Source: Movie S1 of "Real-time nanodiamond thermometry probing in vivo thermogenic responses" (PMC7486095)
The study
The authors use fluorescent nanodiamonds as tiny thermometers inside adult C. elegans worms. They measure temperature from one nanodiamond at a time, keeping it in focus with particle tracking, while changing the surrounding temperature or adding a chemical (the mitochondrial uncoupler FCCP or vehicle).

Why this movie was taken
It is a separate observation of nanodiamonds in a worm on a commercial Leica confocal microscope (552 nm excitation, 645-700 nm emission), not a temperature measurement. In the study, polyglycerol-coated nanodiamonds were injected into the distal gonad arm of wild-type (N2) young adult hermaphrodites, and worms for thermometry were anaesthetised with sodium azide; whether this worm was anaesthetised or given FCCP or vehicle is not stated. Right panel: transmitted-light image of part of the worm, with what appears to be nanodiamond fluorescence in red. Left panel: coloured dots on black, and any lines, probably a particle-tracking overlay of the same field; the colour meaning is not given. Printed clock 00:00 to 52:30, probably min:s. Scale bars 20 µm.

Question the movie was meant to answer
What do the nanodiamonds inside the worm do over the recording, in position and over what distances?

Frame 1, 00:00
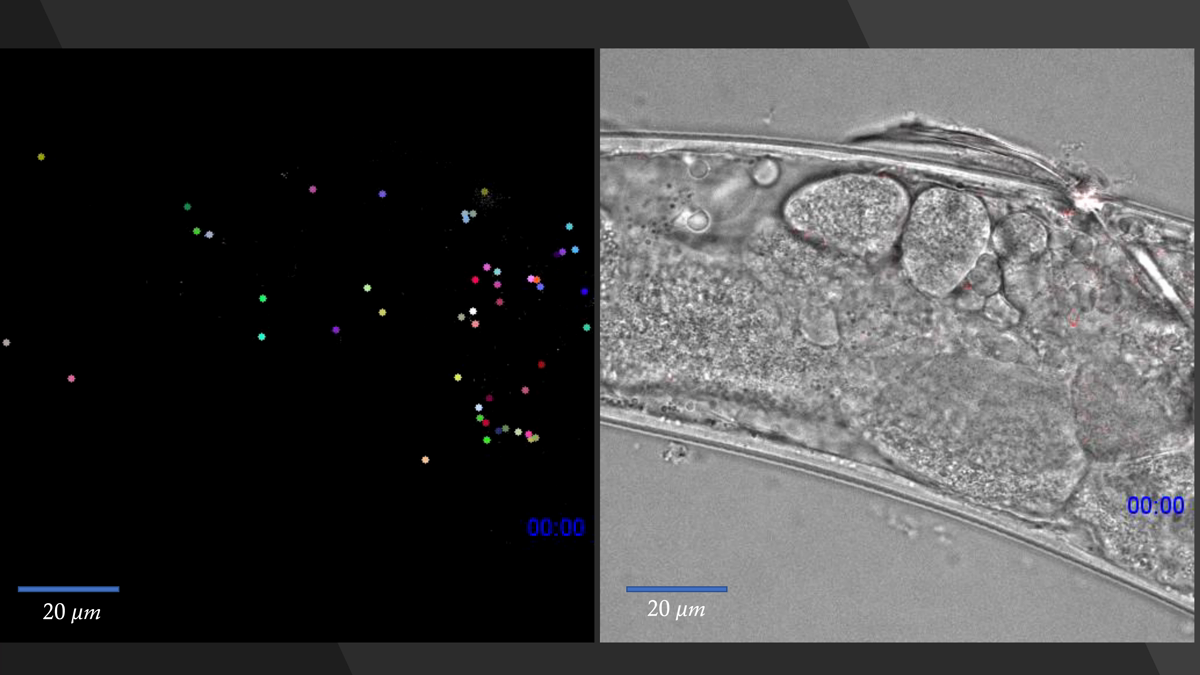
This is the midbody of an adult hermaphrodite, a tube of cuticle and body wall roughly 55-60 µm wide, packed with gonad and gut. In a working gonad, germ nuclei in the distal arm share one cytoplasm, and streaming through that syncytium fills the growing oocytes (PMC8548275), so particles injected there can probably be carried into oocytes and later embryos. The nanodiamonds' nitrogen-vacancy centres fluoresce without bleaching, so the particles can be followed for nearly an hour. Their motion should distinguish confinement in crowded cytoplasm or vesicles from free diffusion, directed transport, or displacement of whole tissues.

At the start, large yolk-like, granular compartments fill the body, probably oocytes or embryos, one with a paler round area that may be a nucleus. Smaller rounded granular bodies lie under the cuticle beside a bright, folded structure, possibly the vulva or a wound; I can't tell which. About fifty particles are marked. They are scattered sparsely through the broad granular tissue but concentrate beneath the folded structure and in one rounded compartment deeper in the body, where they form an arc a few micrometres inside its outline. This suggests uneven delivery or uptake. One optical plane cannot prove they are intracellular. No trajectories exist yet, so mobility, and whether this worm is anaesthetised, remain open.

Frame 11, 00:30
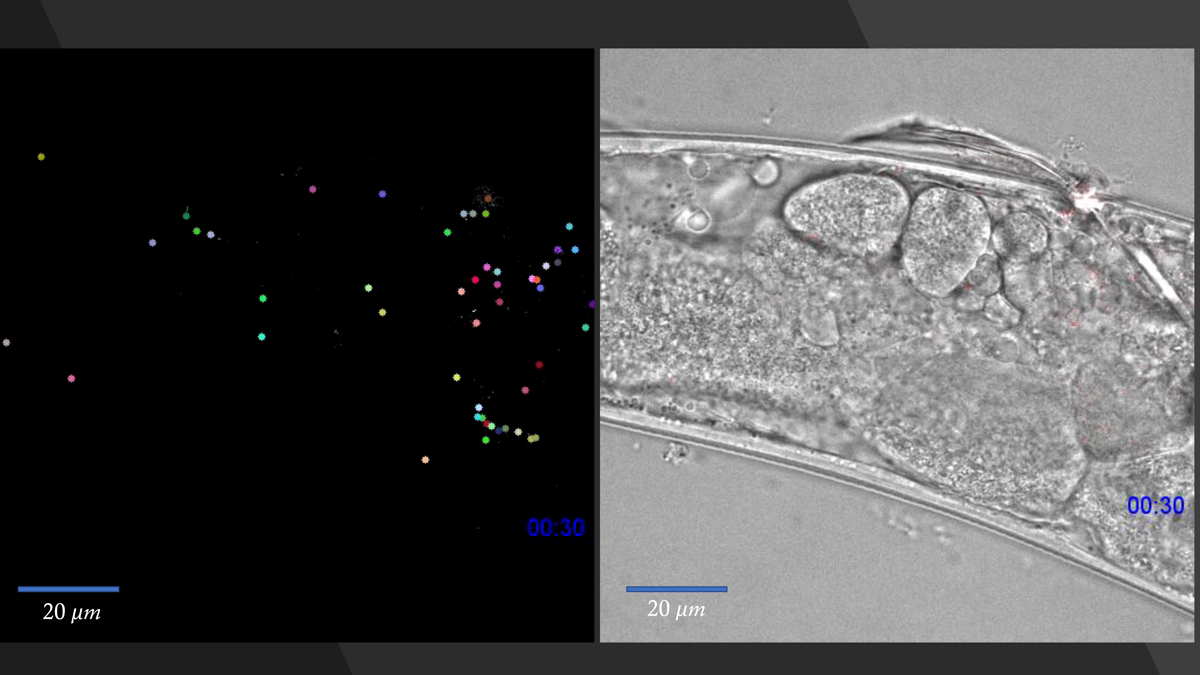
Most nanodiamonds are held nearly in place, with matched markers shifting by about half a micrometre or less in 30 s. In water, a particle of roughly 100 nm (a typical size, assumed here) would diffuse some 20 µm in that time, so these are probably trapped in vesicles, crowded by yolk and organelles, or attached to a surface. The cluster in the deeper rounded compartment keeps its arc along the compartment's edge, which fits confinement there.

One particle differs: at the margin of the largest rounded body under the cuticle, it moves about 2 µm, while two neighbours on that margin barely shift. A single step cannot separate motor-driven transport from local diffusion. The body wall and large compartments stay put, so whole-worm movement does not explain this step.

Several markers appear or vanish, most simply because particles cross the focal plane or detection fails; these are not evidence of long journeys.

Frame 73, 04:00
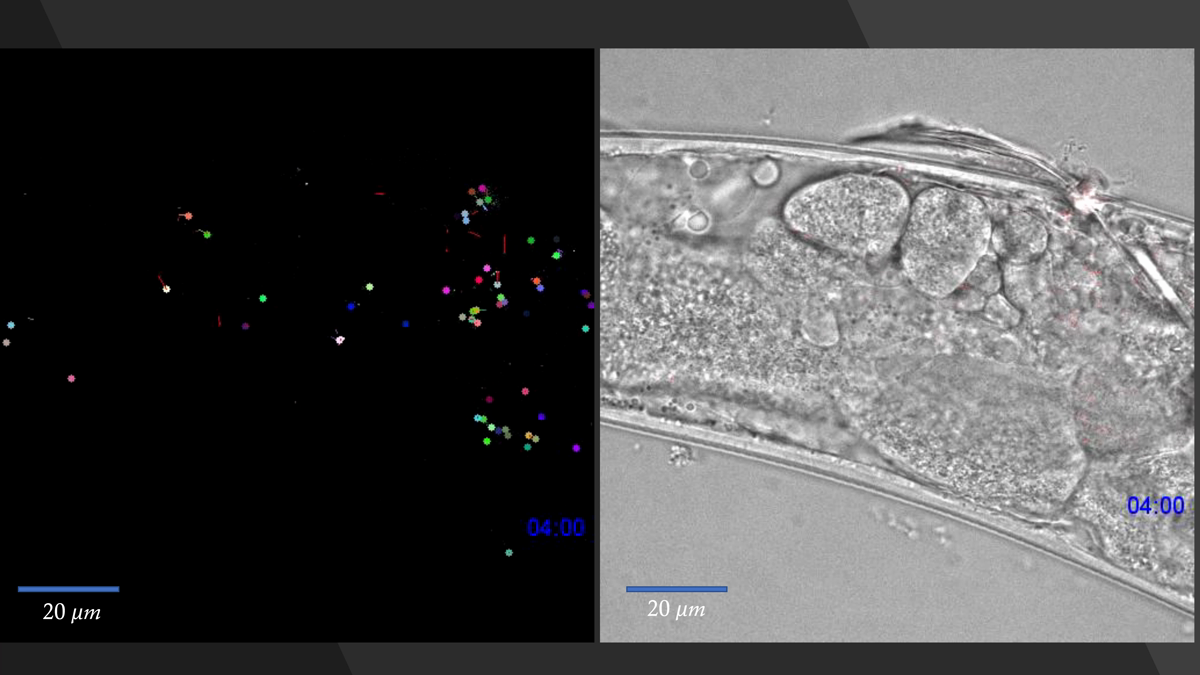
Confinement now looks durable for many particles. Nanodiamonds along the edge of the deeper rounded compartment, and several scattered in the granular tissue, sit within about half a micrometre of where they were 3.5 minutes earlier. That strengthens the case for trapping or attachment, since slow diffusion should have spread them further.

A minority move, but only locally. Lines, presumably recorded tracks, have appeared, mostly 1-4 µm long. In the granular tissue, tracks redraw a small knot around one spot, as caged particles would; two markers share it at 02:00 and 03:00, so more than one particle is probably held there. At the margin of the largest rounded body, a marker shifts about 2 µm, and at the edge of the granular tissue another shifts about 3 µm between 03:30 and 04:00. Some straight tracks lie beneath the folded structure, the longest about 3.5 µm. They could reflect brief motor-driven transport or local flow, but one-step lines could also join two different particles.

The rounded bodies and body wall hold position, while the granular tissue near the deeper body wall rearranges slightly, possibly with a focus change. No collective streaming is evident.

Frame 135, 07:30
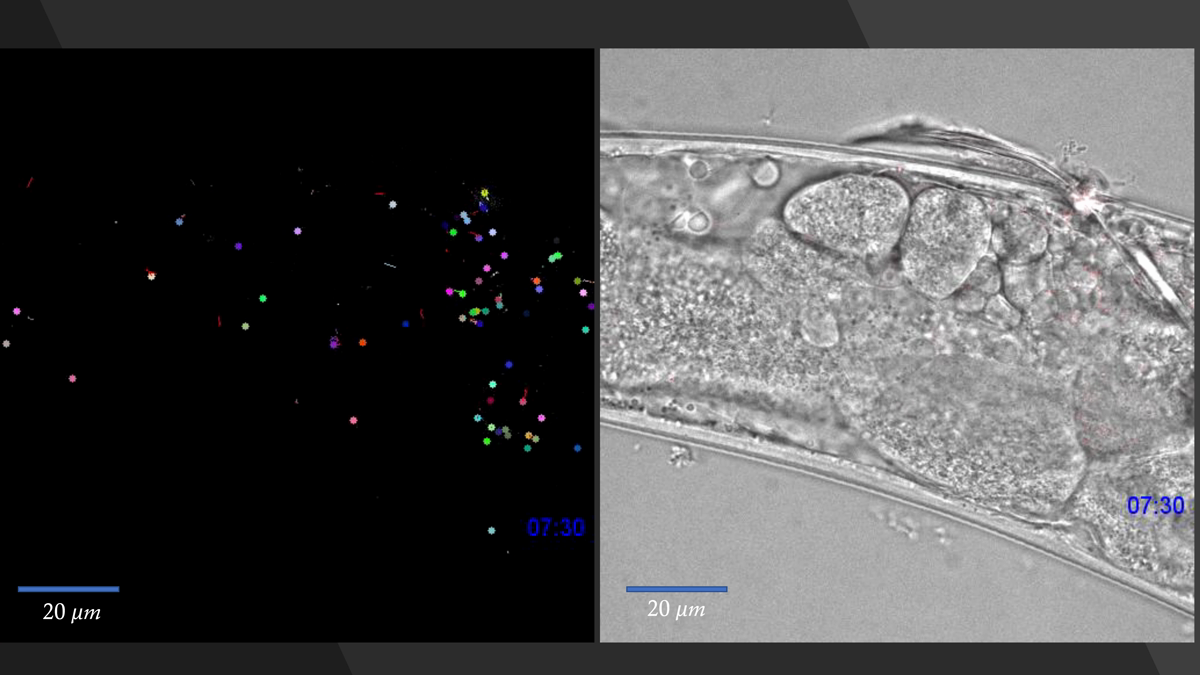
The nanodiamonds remain caged in small domains, and the few longer excursions look like single steps. Around the deeper rounded compartment, most particles in the arc hold position for another 3.5 minutes. One marker beside them shifts about 2 µm between 05:00 and 06:00, drops out, and is at that second site again at 07:30. Its vesicle may have hopped or been briefly carried and then caught again, but two held particles could also have been linked. This does not identify a motor.

In the granular tissue, tracks keep folding onto the small knot, despite changing marker identities. Some markers vanish and return in the same spot, supporting missed detections or small focus excursions over travel.

The straight 3.5 µm track beneath the folded structure does not lengthen and is gone by 07:30, weakening the case for sustained directed transport. Another 2-3 µm line ends where a neighbouring marker had just been, so it may join two particles.

The rounded bodies and body wall barely move, so neither collective streaming nor whole-body movement is carrying particles far.

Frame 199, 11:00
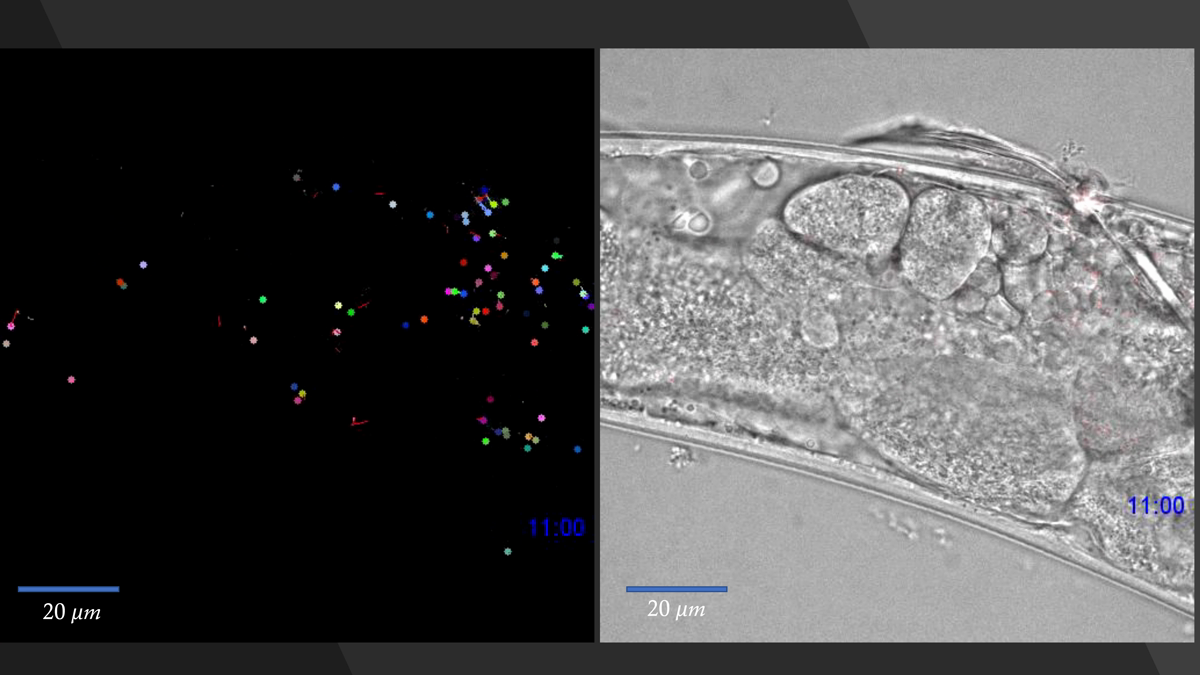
The tissue keeps trapping most nanodiamonds, and confinement is still strongest around the deeper rounded compartment. Most surviving markers in the arc stay within about half a micrometre of their 07:30 positions, which favours attachment or tight caging.

Confinement looks looser elsewhere. Within the outline of the large granular compartment beside the arc, one particle drops out briefly, returns to the same spot and holds it until 09:30. By 10:00 it has shifted just over 1 µm, it rests there to 10:30, and by 11:00 its marker is gone, leaving a track about 3 µm long. A vesicle or pocket of cytoplasm may have moved abruptly, but loss of focus hides what followed. Toward the far end of the broad granular tissue, detections alternate between two spots about 3 µm apart, so either one particle is hopping or two are being linked.

Beneath the folded structure, short lines thicken without extending outward. The rounded bodies and body wall stay still, which fits anaesthesia without proving it.

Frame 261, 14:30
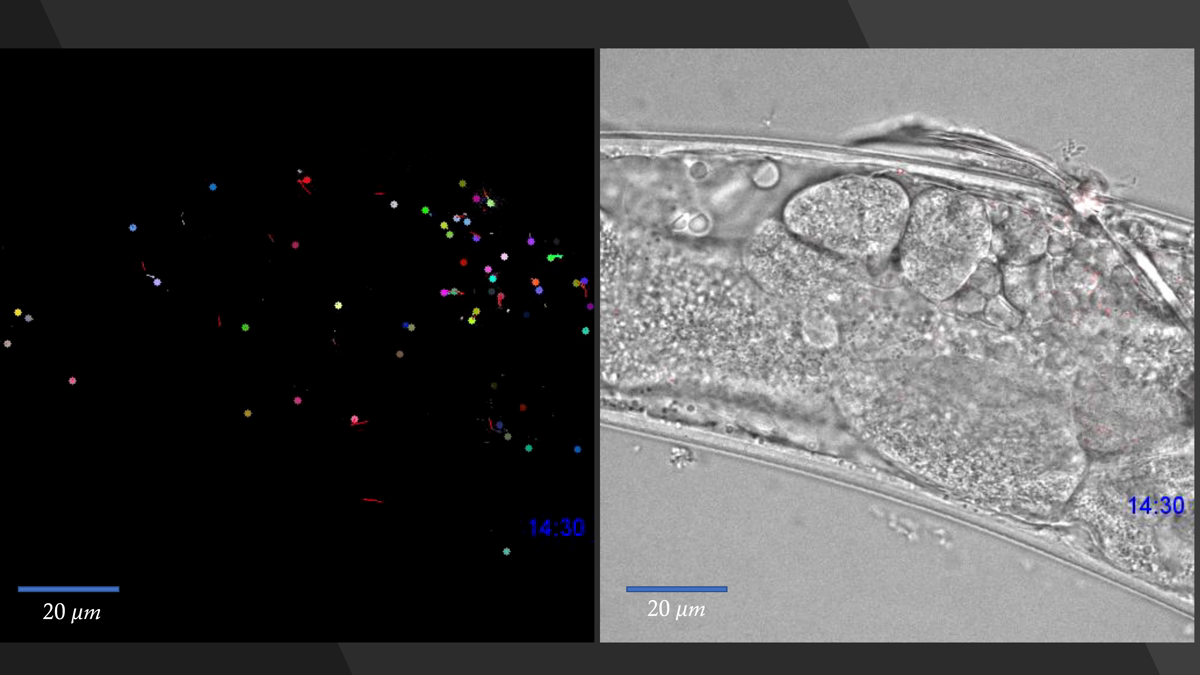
The tissue still holds most nanodiamonds in place, and the exceptions mainly move back and forth between nearby sites. In the granular tissue beneath the folded structure, one marker shifts about 3.5 µm by 12:00, reappears near its starting point by 13:00 and is gone at 14:00. A vesicle hopping between two pockets could do this, as could a tracker swapping two particles that blink in and out of focus. Near the largest rounded body's margin, markers also wander over 2-4 µm with little net gain, arguing against sustained transport there.

The arc around the deeper compartment loses several markers between 13:00 and 14:00, yet its fluorescence remains and the surviving markers stay within about 1 µm. Lost detection is therefore likelier than escape. Near the deeper body wall, a particle sits still from 12:30 to 14:00, then leaves only a 3.5 µm line, too abrupt to trust as motion. With the rounded bodies and body wall unmoved, I see no bulk flow.

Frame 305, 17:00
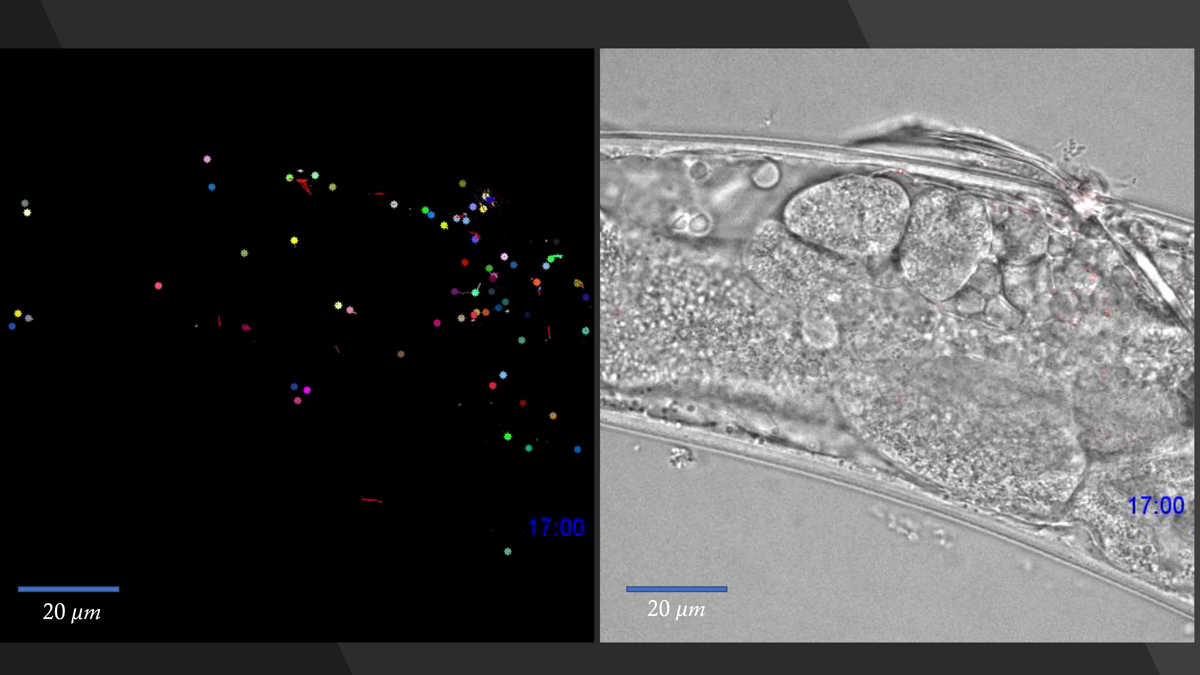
The arc in the deeper rounded compartment has almost disappeared, though its particles have not visibly gone anywhere. From about ten markers at 11:00 it is down to three or four, and from 15:00 its fluorescence fades too. No tracks lead away, and granule texture is changing gradually throughout the worm, so the optical plane has probably slid off particles that are still held.

Elsewhere, markers that move do so in short steps between long rests. Among the small rounded bodies beneath the folded structure, one particle is still from 15:30 to 16:00, shifts about 2.5 µm by 16:30, then is lost. In the granular tissue, another moves about 1.5 µm between 15:00 and 15:30, holds still to 16:00 and disappears. Vesicles may be briefly pushed or carried and caught again, though mistaken linking could also produce single steps.

Missed detection still explains many gaps: one marker in a tight trio drops out at 16:00 and returns to the same spot. Near the deeper body wall, a particle rests at one end of the old 3.5 µm line from 15:30 to 16:30, so that end is probably a real holding site. More isolated markers appear by 17:00, but without tracks they suggest particles entering focus or false detections, not arrivals. The rounded bodies and body wall remain in place, so I see no bulk flow.

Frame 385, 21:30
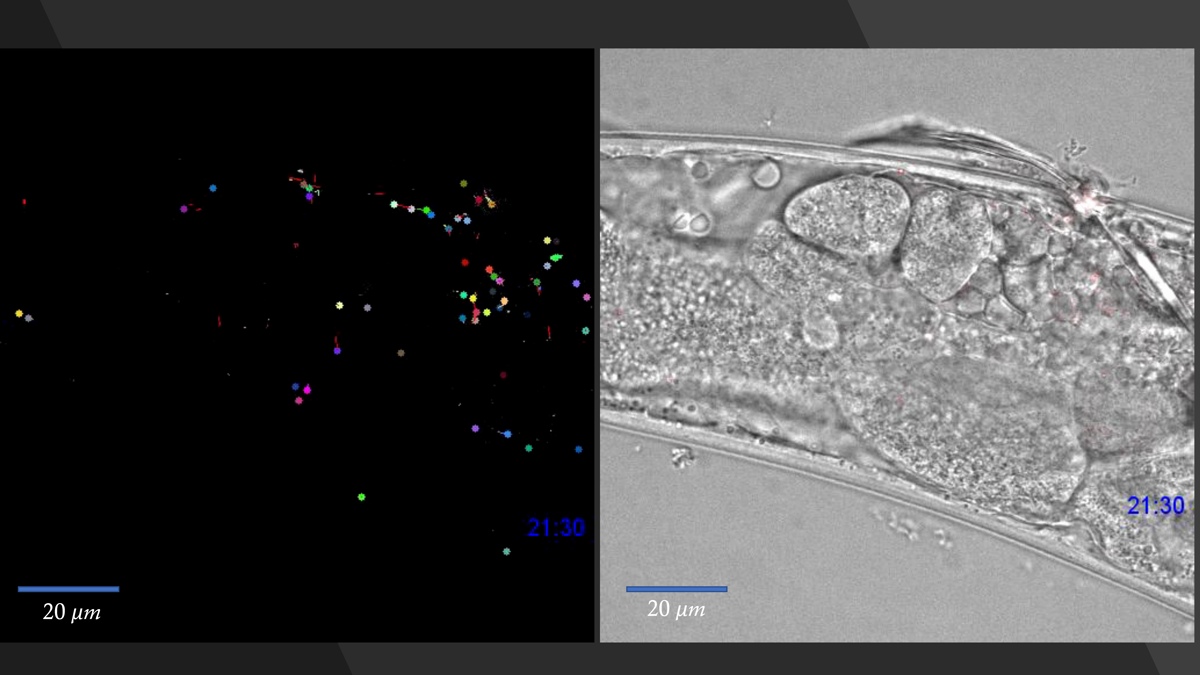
The tissue still holds nanodiamonds at fixed sites, and the losses look like a change of focus. In the arc of the deeper rounded compartment, markers fall from about four at 17:00 to one at 19:00, with little fluorescence left. Granule texture has meanwhile changed gradually across the worm, body wall included, as it would if the optical plane slid through tissue that stays put. An old site in the arc is marked again by 20:00; by 21:30 that marker has jumped about 2 µm to a site already marked at 17:00, so it may have passed to another held particle. A trio at the edge of the large granular compartment barely shifts.

Beneath the folded structure, a 3 µm line joins two sites that are both occupied again by 21:30, and a roughly 5 µm line spans two simultaneously occupied sites. Such lines probably link neighbours, weakening the case for fast transport. A roughly 2.5 µm step in the granular tissue between 20:30 and 21:30 runs between old holding sites near the knot.

Bright scan noise crosses worm and background at 17:30, and markers jump from about fifty to about seventy at 18:00 before falling back, so many of those are false. The rounded bodies and body wall stay put, so bulk flow remains undetected.

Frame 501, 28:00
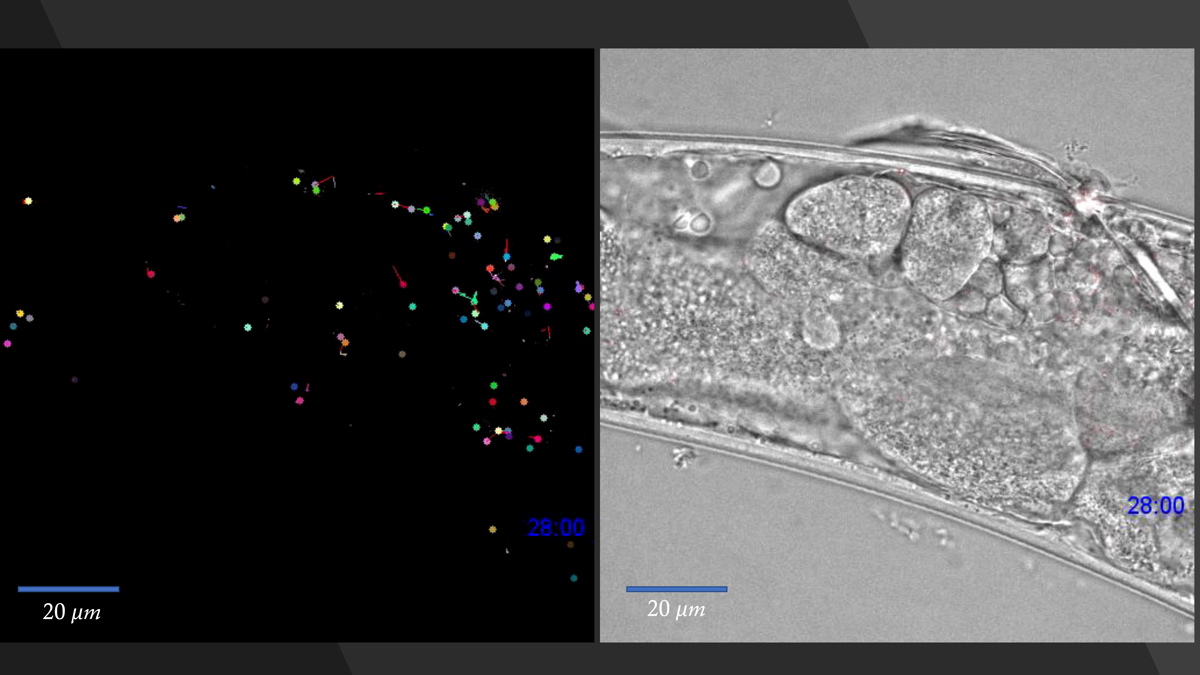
The deeper rounded compartment still holds its nanodiamonds. Markers return to its arc mainly between 24:30 and 28:00, rising from about three to nine, all inside the outline. Fluorescence returns with them, and granule texture throughout the worm, which differed most from the start at about 22:00, is becoming more like its early appearance. The optical plane is therefore probably sliding back onto particles that never left; no tracks lead in from outside to suggest new delivery.

Elsewhere, tight caging continues. Two of the trio at the large granular compartment's edge stay within about half a micrometre for 6.5 minutes; the third drops out, leaving a short track. In the granular tissue, markers wander within a patch about 3-4 µm long, but two are present at once, so this need not be one vesicle.

Beneath the folded structure, one marker steps about 3.5 µm between 22:30 and 23:00, then stays within about 1 µm to 24:30. Its end site is occupied again by 28:00 under another identity. This is either a vesicle hopping to a new pocket or linking of two particles. The tissue outlines stay put, with no bulk flow.

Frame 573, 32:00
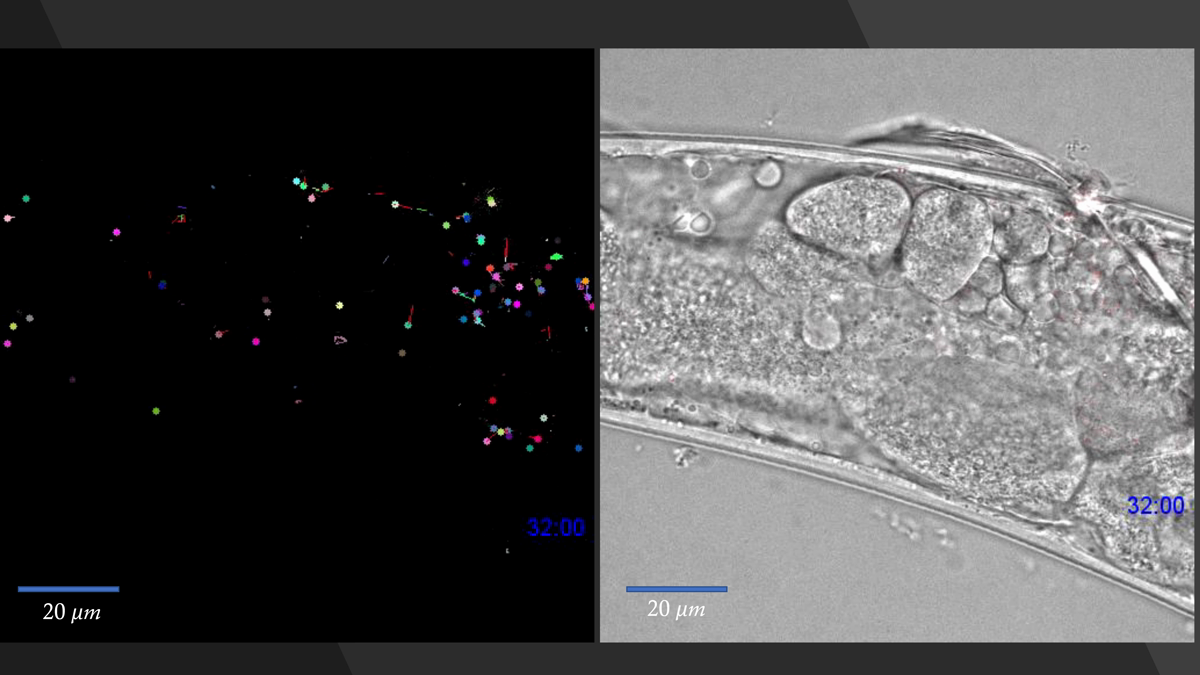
The tissue still cages its nanodiamonds. In the granular tissue, one particle barely shifts throughout these four minutes. Another site, marked from 29:30 to 30:30 and then blank, is occupied again at the same spot at 32:00; it had also been marked at 26:30, so at least some new detections are probably held particles coming into focus. In the arc around the deeper compartment, a few markers drop out, but the remaining ones stay at their old sites.

The clearest step is in the granular tissue, where one marker shifts about 3.5 µm between 28:30 and 29:00, then rests to 32:00. A vesicle may have hopped, but at 31:00 both its starting and end sites are occupied, so the tracker may have joined two particles.

In a healthy gonad arm, the ovulation cycle repeats roughly every 20 minutes (PMC6473838), and early embryos cleave about as fast. Over 32 minutes, I see neither oocyte advance nor cleavage here, which suggests stalled physiology, perhaps from anaesthesia or injury. That would leave little flow to carry particles far.

